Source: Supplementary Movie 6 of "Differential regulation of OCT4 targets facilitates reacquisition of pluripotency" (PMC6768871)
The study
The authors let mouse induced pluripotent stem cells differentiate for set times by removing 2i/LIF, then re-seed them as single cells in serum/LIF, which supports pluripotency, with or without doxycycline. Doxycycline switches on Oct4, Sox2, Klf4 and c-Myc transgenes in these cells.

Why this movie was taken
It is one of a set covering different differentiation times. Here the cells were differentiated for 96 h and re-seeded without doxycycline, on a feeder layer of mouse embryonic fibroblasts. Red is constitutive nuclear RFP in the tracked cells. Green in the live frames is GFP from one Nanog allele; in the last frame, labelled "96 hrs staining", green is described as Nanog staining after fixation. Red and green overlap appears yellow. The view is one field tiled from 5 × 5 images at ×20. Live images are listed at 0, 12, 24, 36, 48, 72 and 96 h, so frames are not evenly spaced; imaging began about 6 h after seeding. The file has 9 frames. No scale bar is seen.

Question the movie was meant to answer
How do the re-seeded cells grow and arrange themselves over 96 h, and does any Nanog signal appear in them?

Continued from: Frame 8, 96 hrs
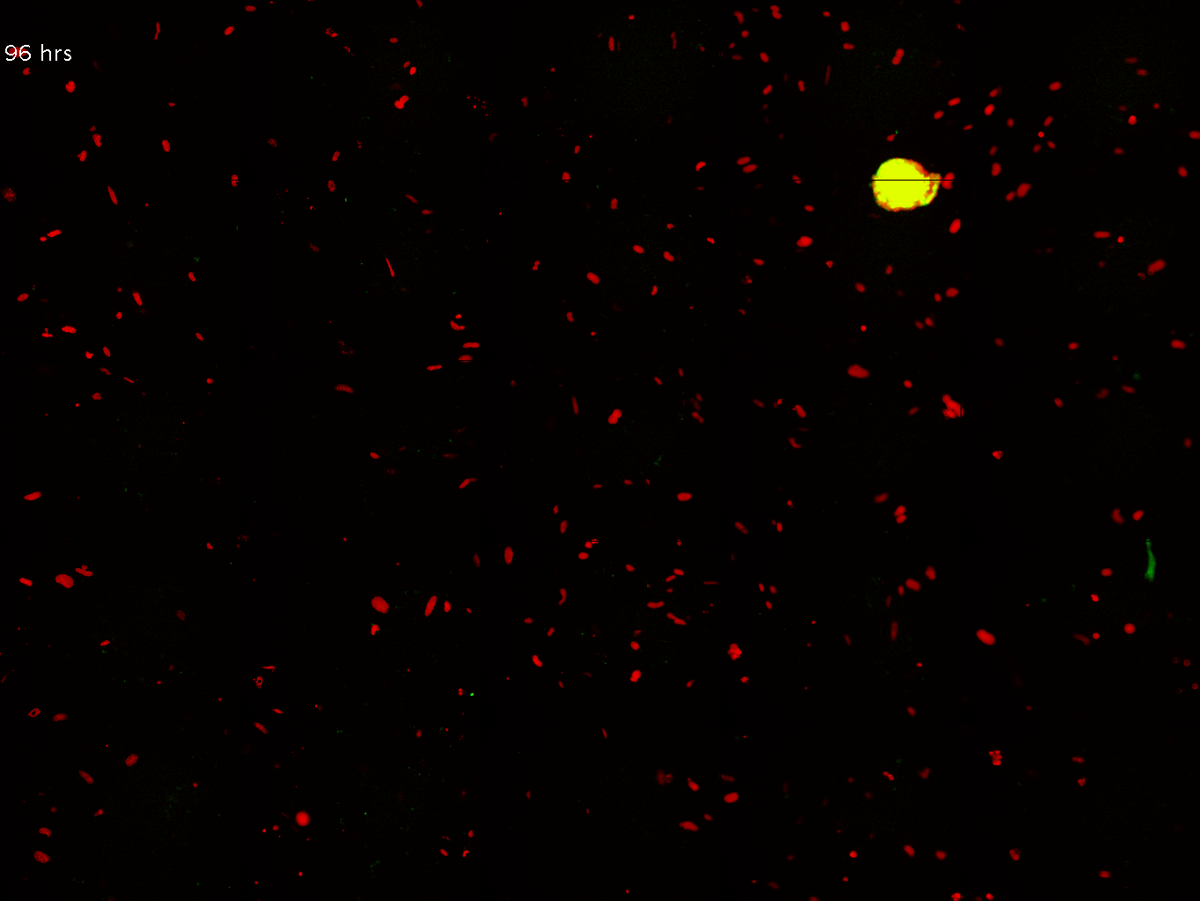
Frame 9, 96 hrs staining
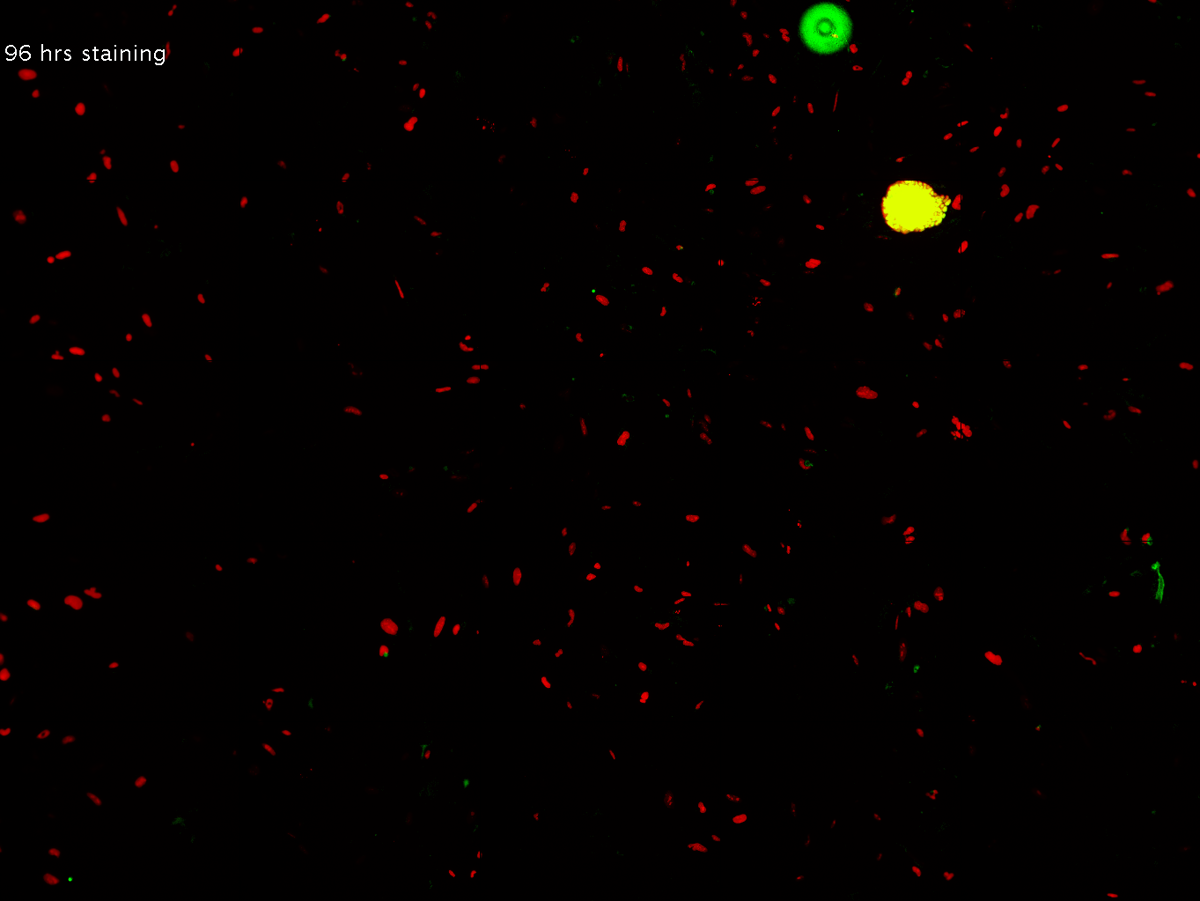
The cells are now fixed, so this frame tests Nanog protein in the same cells rather than showing further growth. The scattered RFP nuclei keep their arrangement and the colony is about the same size. Nanog signal fills the colony, agreeing with the live reporter. Surviving GFP could contribute if it shares this channel, but in a companion movie, of cells differentiated for 48 h and given doxycycline, colonies without detectable live GFP light up at this step, so the staining reports more than the reporter.

Small, rounded, tightly packed units now resolve along the margin and in the tongue, as expected of naive-like colony cells. Most of those in the tongue carry Nanog signal, while the large nuclei beside it do not. The one-sided GFP-poor rim is gone, leaving only a narrow RFP-rich border on all sides. This weakens my suggestion of local differentiation there: much of the GFP-poor rim was probably thin, blurred or low-reporter colony edge, and since the reporter reads a single Nanog allele, cells there could hold Nanog protein while GFP was low.

Almost all scattered nuclei lack Nanog; the few specks or crescents touching them look like debris or nonspecific staining. In this field, pluripotency thus stays confined to one colony, whose founder's state remains unknown.

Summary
When 2i/LIF is removed, the Nanog–Oct4–Sox2 network is known to collapse; in other mouse cultures, the capacity to form naive colonies in 2i/LIF falls to about 10% after 48 h without 2i (PMC5399622). This movie tests whether serum/LIF and feeders, without transgenes, can sustain or restore pluripotency after 96 h. At 0 h the cells were sparse, mostly single, and without convincing Nanog-GFP. By 12–24 h nuclei had become larger and oval, and loose groups formed and came apart, as expected of motile, weakly cohesive cells.

One cluster behaved differently. It carried a faint GFP patch at 12–18 h, became a mottled clump of small packed nuclei at 24 h and was a compact Nanog-GFP-positive colony by 36 h. It then grew as one mass, its area rising roughly fivefold from 36 to 96 h, with upward piling probably hiding further growth. GFP strengthened through its core, partly because cells stacked up, and Nanog staining filled it after fixation.

The remaining cells stayed scattered and almost all Nanog-negative. Their detected number was flat from 24 to 48 h, then fell by about 40% by 96 h, probably because death exceeded division, though a change of display cutoff at 72 h, RFP loss or focus could contribute.

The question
The movie answers the question clearly for this field. Most re-seeded cells spread and disperse without forming compact colonies or showing detectable Nanog, while one colony, among about 430 RFP nuclei seen at the start, grows cohesively and is Nanog-positive. The 12–24 h frames show its uncertain beginnings, 36–96 h its growth, and the staining frame agrees on Nanog protein. The movie only partly addresses where this colony came from: its founder may have reactivated Nanog or never left pluripotency, and the gaps between frames hide its lineage. The companion field with doxycycline shows the same dispersal and no Nanog-positive nuclei, but one field of each cannot give a reliable frequency, or show whether doxycycline makes a difference.

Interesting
1. The GFP patch at least tripled in area between 18 and 24 h and grew about threefold again by 36 h, faster than ordinary division, and then slowed to about 80–95% per 24 h. Early expansion may therefore reflect Nanog-GFP rising past detection in cells already packed together, followed by growth through division. Confidence is moderate, with one colony and a display that clips weak signal. Imaging every 15–30 min with a sensitive Nanog reporter and an E-cadherin reporter would show the order.

2. Large GFP-negative nuclei touched the colony at 24–36 h, and similar Nanog-negative nuclei lay beside it at the end. Contact with pluripotent cells therefore seems insufficient to switch on Nanog, suggesting that a cell's internal state, perhaps its chromatin, matters. I am fairly confident of the pattern, less so of the cause. Mixing differentiated RFP cells with differently labelled pluripotent cells would test it.

3. An RFP-rich, GFP-poor rim stayed mainly on one side of the colony while it was alive, yet after staining only a narrow, even border remained. The single-allele reporter may have under-reported Nanog on that side, or position in the colony might influence Nanog, but thin edges, focus and core saturation could mimic this. Confidence is low; unsaturated confocal stacks comparing GFP with Nanog protein per nucleus, with differentiation markers, would help.

